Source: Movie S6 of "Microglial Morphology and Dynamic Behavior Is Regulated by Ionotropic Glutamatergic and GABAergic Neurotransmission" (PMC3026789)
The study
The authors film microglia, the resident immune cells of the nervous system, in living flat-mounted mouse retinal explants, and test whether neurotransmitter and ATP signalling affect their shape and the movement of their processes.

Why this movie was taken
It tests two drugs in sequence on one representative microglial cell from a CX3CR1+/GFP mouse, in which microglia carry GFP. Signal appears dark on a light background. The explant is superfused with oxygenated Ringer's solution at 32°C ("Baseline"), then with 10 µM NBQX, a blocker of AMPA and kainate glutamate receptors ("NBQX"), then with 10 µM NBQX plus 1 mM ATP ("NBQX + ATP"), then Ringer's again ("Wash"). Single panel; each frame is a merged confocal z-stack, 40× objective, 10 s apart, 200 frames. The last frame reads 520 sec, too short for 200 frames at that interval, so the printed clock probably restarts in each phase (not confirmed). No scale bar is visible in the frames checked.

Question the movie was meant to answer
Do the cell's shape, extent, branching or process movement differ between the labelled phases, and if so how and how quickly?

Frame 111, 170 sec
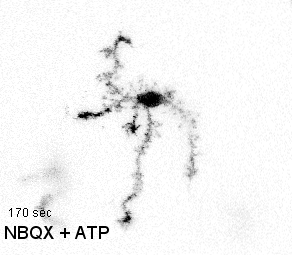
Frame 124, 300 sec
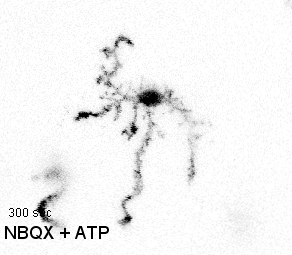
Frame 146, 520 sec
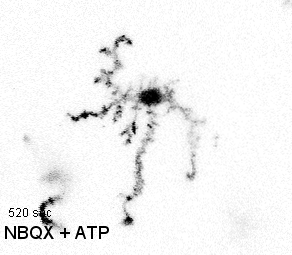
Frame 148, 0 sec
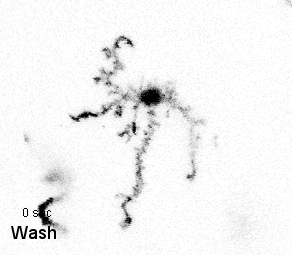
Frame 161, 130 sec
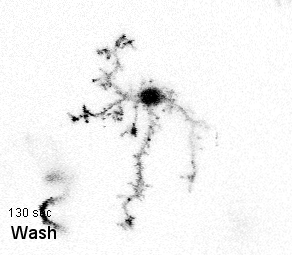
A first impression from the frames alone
ATP sprouting is mainly proximal; two blunt ends stay smooth and re-branch together only in wash. Seen: under NBQX + ATP the soma and inner trunks bristle by frames 103-111. The outer club of the sideways process stays dark and mostly smooth, later only thinning and becoming jagged, and the looped arbor's hook also stays largely unbranched. In early wash, around frames 156-160, both ends break into knots and twigs while the fringe near the soma thins. The notes treat the sprouting as whole-surface and the tip growth as separate events. Inference: two growth programmes may exist, a shaft and soma programme driven by bath ATP and a terminal programme suppressed by NBQX or by saturating ATP. Known: uniform saturating agonist can abolish local gradients that guide tips. The lowest knob and the bulb beneath the soma did splay early, so the rule is not universal.

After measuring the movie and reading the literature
ATP sprouts fade at two microglial branch ends
In one retinal microglial cell shrunk by a glutamate blocker, adding ATP made two of six branch ends sprout and then lose most of those sprouts within a few minutes, while all five measured trunk stretches kept gaining fine branches; other ends, and other cells, did not follow this pattern.

The cause of this pattern is untested, and the pattern did not repeat in either other ATP movie. What follows concerns one cell.

NBQX strips the cell to smooth arms. When ATP is added, fine branches appear over much of the surface. The first reader saw growth mainly near the soma, two blunt ends smooth until wash, and inferred two growth programmes.

The end state is partly right. Using the same time windows and local alignment everywhere, all five trunk stretches gain fine area through the ATP phase. Two of six ends, the hook and the lowest knob, sprout and then lose most of it, at three thresholds. The hook's twigs are plain at frames 100-104 and gone soon after; the knob splays, then slowly compacts. So the hook was not unresponsive. The club showed small knots, but its later loss is unclear, as is the right tip's. The bulb and the hook's side twig do the opposite and gain. The side twig lies as far from the soma as the hook, so neither 'end versus shaft' nor distance accounts for the result. Early timing does not separate ends from trunks by more than one frame.

In wash, the hook and club branch together about 100 s after the label. The side twig rises too, but the knob does not, and the inner sideways process rises as much. Trunk fringe dips in four of five stretches at one threshold, three at another, while two inner regions do not; an earlier measure disagreed. The reader's thinning is thus mixed. A slight focus or soma-shape change cannot be excluded.

The other movies speak against a general rule. With ATP alone (S4), three of four ends keep their growth, including a dense far tip; one falls slowly. With NBQX and ATP together (S5), a thick club lags but branches before wash, and one end grows a twig in drug that shortens in wash. After NBQX alone (S1), recovery is slow. Only S6 had a long NBQX period first, so prior retraction remains possible.

The source paper reports whole-cell rescue; Fig 7B shows this cell in stills, with no regional comment. The nearest paper opened reports extension toward and retraction away from an ATP pipette, organised by the source.

I conclude that variation between processes is the likeliest reading. Two programmes are not supported. More cells given NBQX then ATP, with each drug washed out separately, would decide.

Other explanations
1. Saturating ATP abolishes tip guidance, released on wash (about 8%). For: shared wash timing of hook and club. Against: S4 far tip grows throughout 1 mM ATP (0.15, 2.35, 3.43, 4.50, 5.13); the S6 knob does not re-branch in wash. 
2. NBQX, or about 8 min of prior NBQX retraction, makes some ends unable to hold sprouts (about 17%). For: S4 without NBQX mostly keeps its ends. Against: S5 low tip reaches 2.82 under NBQX+ATP; S1 recovers slowly after NBQX wash. Prior retraction is untested. 
3. Material moves from ends and soma to trunks (about 10%). For: hook signal and dark soma area fall as trunks gain. Against: no membrane measured; bleaching or focus could dim them; the bulb gains too. 
4. Focus, glare or registration produces the loss (about 5%). Against: twigs seen, then lost, at two ends and three thresholds. For: projections, hand-drawn boxes, soma result depends on registration.

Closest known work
PMC13296839 (opened) is nearest: with an ATP pipette in brain slices, processes facing the source extend while those facing away retract within minutes. Same: growth and loss together in one cell. Differs: 'proximal' there means near the source, not the soma; no bath ATP after NBQX, no brief tip sprouting. What is left as new is only the region-by-region time course in this one cell. 
PMC3026789 (opened, source): whole-cell rescue. 
PMC5783715 (passages): P2Y12-directed motility versus THIK-1-dependent surveillance; no tip/trunk map. 
PMC4881984 (passages): widespread ATP disturbs microgradients and motility, over hours to a day. 
PMC3630369 (passages): review citing the source.

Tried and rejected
My first report compared an early maximum with a late mean, which exaggerates loss; a check replaced it with equal-type window means, and club and right tip then became unclear. Claims dropped: that several far ends lose sprouts, that ends respond first, that distance from soma explains it, and that thinning in wash is absent. The local-registration numbers for the S5 left lower end missed a long twig visible in a check and are not used. Soma-only registration disagrees with local registration at the soma top and in wash. Skeleton ends and turnover were noisy. Nine searches (open PMC titles and abstracts) found no match; this is not proof of absence.

